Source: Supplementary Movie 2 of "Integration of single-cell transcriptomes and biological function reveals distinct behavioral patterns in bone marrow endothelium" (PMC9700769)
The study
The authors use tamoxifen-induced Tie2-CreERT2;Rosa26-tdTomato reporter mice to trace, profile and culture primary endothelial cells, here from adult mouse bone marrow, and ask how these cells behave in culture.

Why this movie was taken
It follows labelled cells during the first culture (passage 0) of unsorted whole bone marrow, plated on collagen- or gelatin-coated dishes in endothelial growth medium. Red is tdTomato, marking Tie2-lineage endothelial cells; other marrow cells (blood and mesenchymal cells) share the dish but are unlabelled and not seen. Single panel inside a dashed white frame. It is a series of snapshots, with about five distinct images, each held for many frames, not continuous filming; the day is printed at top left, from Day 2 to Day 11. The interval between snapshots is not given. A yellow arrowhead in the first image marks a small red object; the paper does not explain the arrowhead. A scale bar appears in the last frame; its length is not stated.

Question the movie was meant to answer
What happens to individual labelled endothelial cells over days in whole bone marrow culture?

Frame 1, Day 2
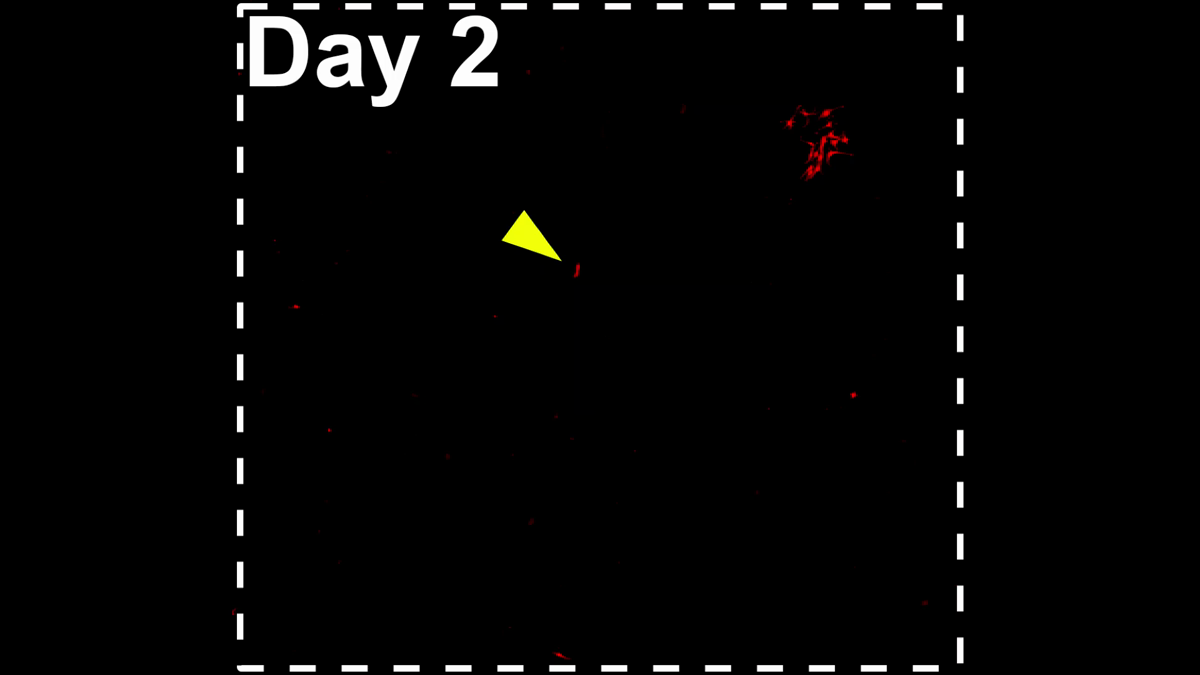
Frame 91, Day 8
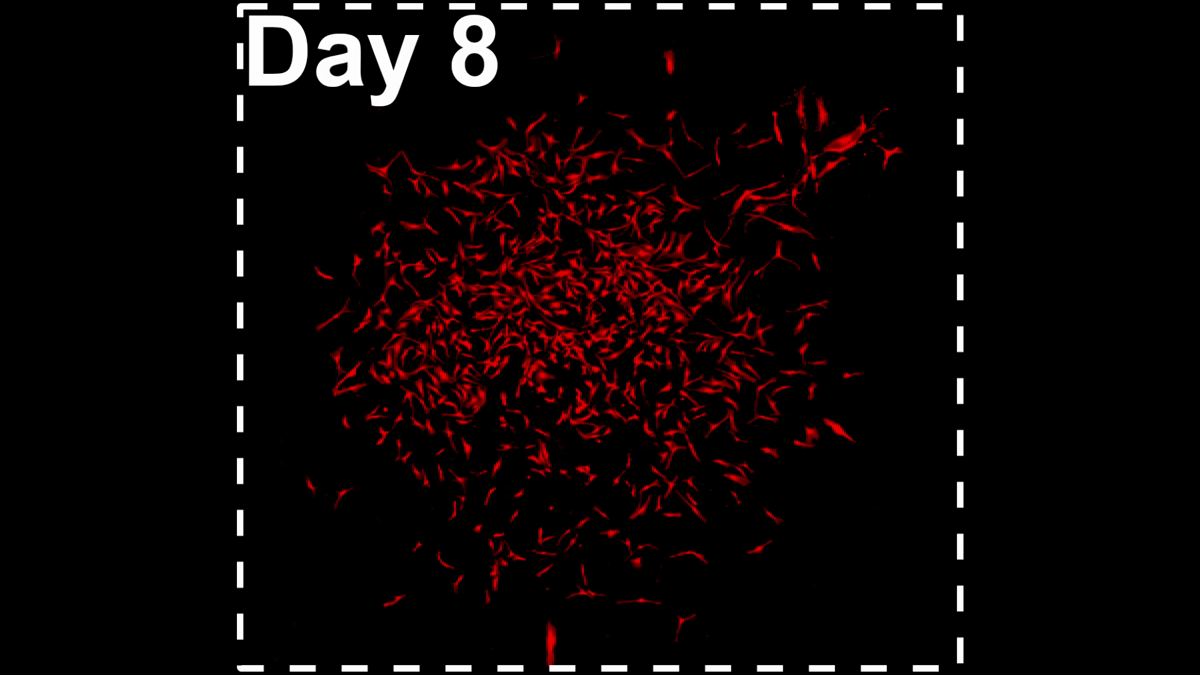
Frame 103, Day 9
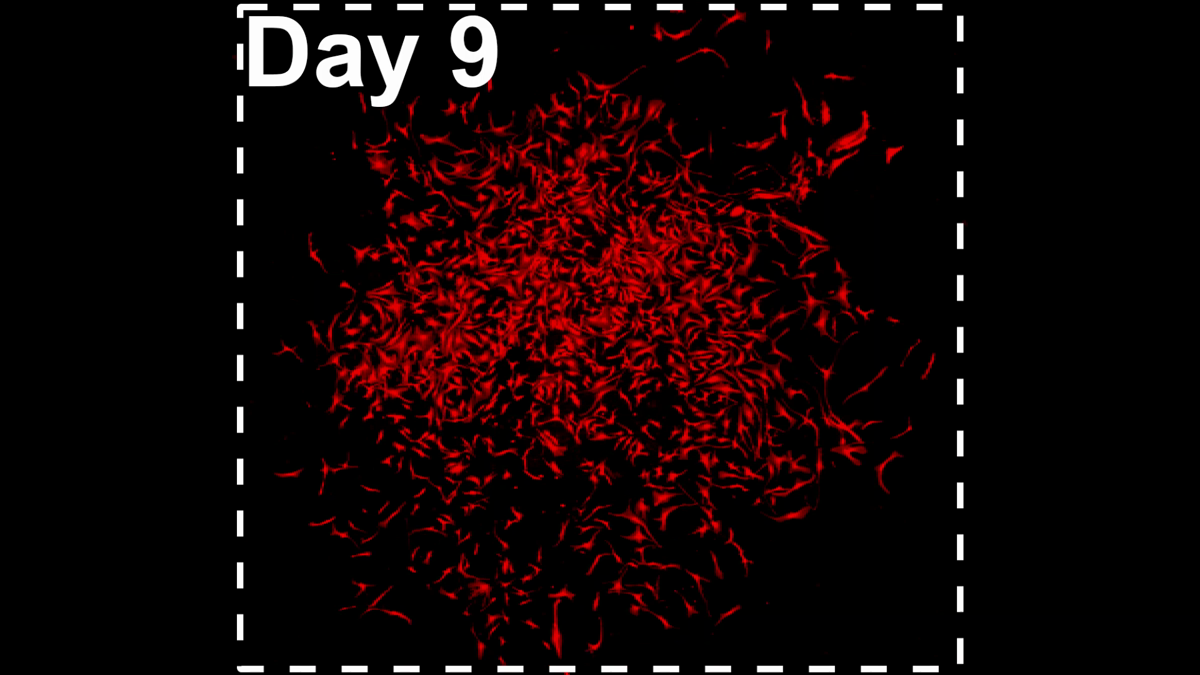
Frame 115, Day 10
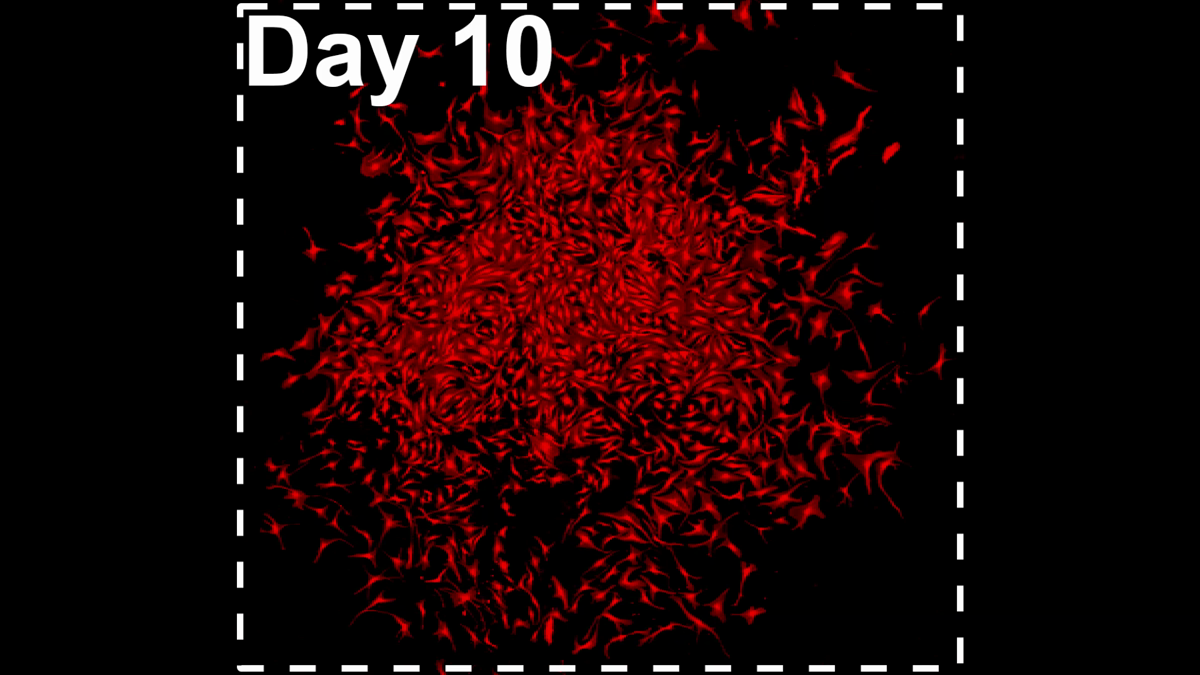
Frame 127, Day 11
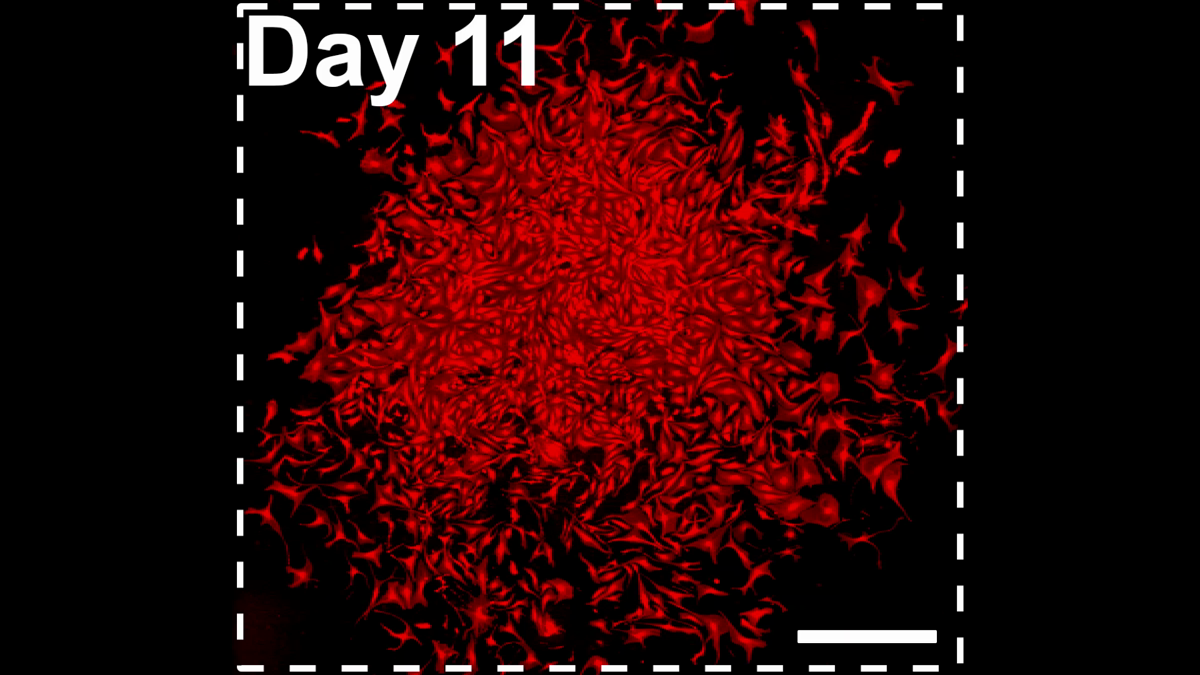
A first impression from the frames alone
A small late-spreading cell probably founds almost the whole colony, while the well-attached cluster barely multiplies. Seen: on Day 2 the cluster has several spread cells with processes, and the arrowhead object is one small, isolated cell. By Day 8 several hundred labelled cells are centred near the arrowhead site, while the cluster is a handful of larger, longer cells. A few large cells still lie there on Day 11. Known: all carry the same inherited reporter and share the dish, so medium and coating do not explain the difference. Inference: growth capacity is unequal and runs against early spreading, as if rare progenitor-like and mature endothelial cells coexist. Vessel of origin, isolation damage or local unlabelled neighbours could also explain it. Clonality is not proven.

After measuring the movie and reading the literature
One marked cell outgrows its neighbours in marrow
In one dish of mouse bone marrow, a colony of hundreds of blood-vessel lining cells arises where one small marked object lay on day 2, while a nearby patch of a dozen or more cells and three other lone cells mostly enlarge and hardly increase in number.

Clonality, cell type and division cannot be tested here: there is one colour, one image per day, no stain and one field. The one usable comparison, Movie 1, does not repeat the idle cluster: both clusters there grow.

What is seen is a strong contrast. The movie holds ten daily images, Day 2 to Day 11. On Day 2 four sizeable lone objects and one patch of a dozen or more spread cells are labelled. One of the four, at the arrowhead, marks where a colony appears: a few cells on Day 3, about twenty on Day 4, eighty on Day 5 and several hundred on Day 7. The patch changes by no more than about 2.5-fold at four detection settings. The other three lone objects do not found colonies; two clearly enlarge six- to eightfold, though small extra objects near one leave a single division possible, and the third is cut by the frame. An empty gap separates patch and colony until they grow together, so the patch is an unlikely source.

The proposed rule, that growth runs against early spreading, fails in this field. The arrowhead object was already the largest and most elongated lone object, about 119 um long. Two smaller, rounder cells spread later and founded nothing. One founder cannot establish the opposite rule either.

A single founder is plausible but not shown. Counts from Days 4-6 extrapolate to between 1.9 and 3.8 founders, and Day 3 cells are scattered up to 0.6 mm away. Suspended cells could settle after Day 2, since they are partly removed only on Day 4-5. I put strict clonality at about 45%. Local macrophages or mesenchymal cells, unlabelled here, alter growth in the paper's own tests, so intrinsic difference is also not established.

The authors already present this field as clonal expansion in Supplementary Fig. 1h, and used it to answer a referee who doubted clonality. They also report greater expansion of Emcn-negative than Emcn-positive cells. I found no comment on the patch or the enlarging lone cells in the passages read. In mouse lung, rare endothelial cells expand clonally while others hardly divide. In sorted marrow endothelium, many cells of every subtype form small colonies and a rare progenitor is not supported.

Verdict: the observation stands, mostly as the authors' own point. What remains new is small: one cluster and three lone cells that did not expand beside one colony. A progenitor reading is untested and the late-spreading rule is not supported.

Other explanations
1. Several founders, or cells settling from suspension after Day 2. For: 1.9-3.8 back-extrapolated founders, wide Day 3 scatter; half the suspension is removed only on Day 4-5. Against: no other labelled cell close by on log-scaled Day 2. About 50%.
2. Cluster seeds the colony. Against: gap of 167 to 102 px on Days 3-5, shrinking only as the colony expands. About 5%; daily gaps leave a single migrant possible.
3. Cluster is a damaged or senescent vessel fragment. For: compact on Day 2, frayed cells and debris. Against: lone cells enlarge likewise, so being grouped is not needed. About 35%, compatible with the main explanation.
4. Cluster is the network-forming Emcn-positive type. For: limited proliferation after first culture. Against: these cells expand about 48-fold in first culture and no web forms here. About 20%.
5. Local unlabelled macrophages or mesenchymal cells: the paper shows they raise or lower growth. Untestable here, and a real alternative to intrinsic difference; about 30%, compatible with any number of founders.
6. Segmentation or display artefact: under 3%, visible by eye and at four settings.
7. Slow cells are not endothelial: reporter not detected in CD45+ cells, not excluded per cell.

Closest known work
Nearest opened: PMC9700769 (source), same field and same single-cell claim. What is left is only the side-by-side failure of one cluster and 3 lone cells to expand.
PMC3473016 (opened, passages): in sorted mouse lung endothelium, rare c-kit+ cells expand clonally while others have very limited proliferative capacity, shown with GFP mixing. Same kind of inequality; differs in organ, sorting and proof of clonality.
PMC11602546 (opened, clonogenic section): single sorted mouse marrow endothelial cells, about 1 in 4-5 of each subtype forms a colony, mean output 3.3-8.6 cells, lowest for arterial cells; rare progenitor not supported. Speaks against inferring a rare progenitor or an arterial founder from one dish, though feeder and culture differ.
PMC3706928 and PMC2911414: search entries only, not opened.

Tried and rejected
Debris registration: modest match Day 2-3 (10 votes), none reliable Day 3-4 (4 votes). A first back-extrapolation used hand-adjusted early counts for doubling times; replaced by detector counts at four settings. Early spreading as predictor: rejected. Movie 1 region counts: colony region 21 to 111, clusters 18 to 70 and 10 to 26; confounded by migration and against a general non-growing cluster. Movie 1 linking of 15 isolated objects: 3 kept, of which 2 later had neighbours; too many lost links to support a rate. By eye, a few lower cells there stay alone and brighten.

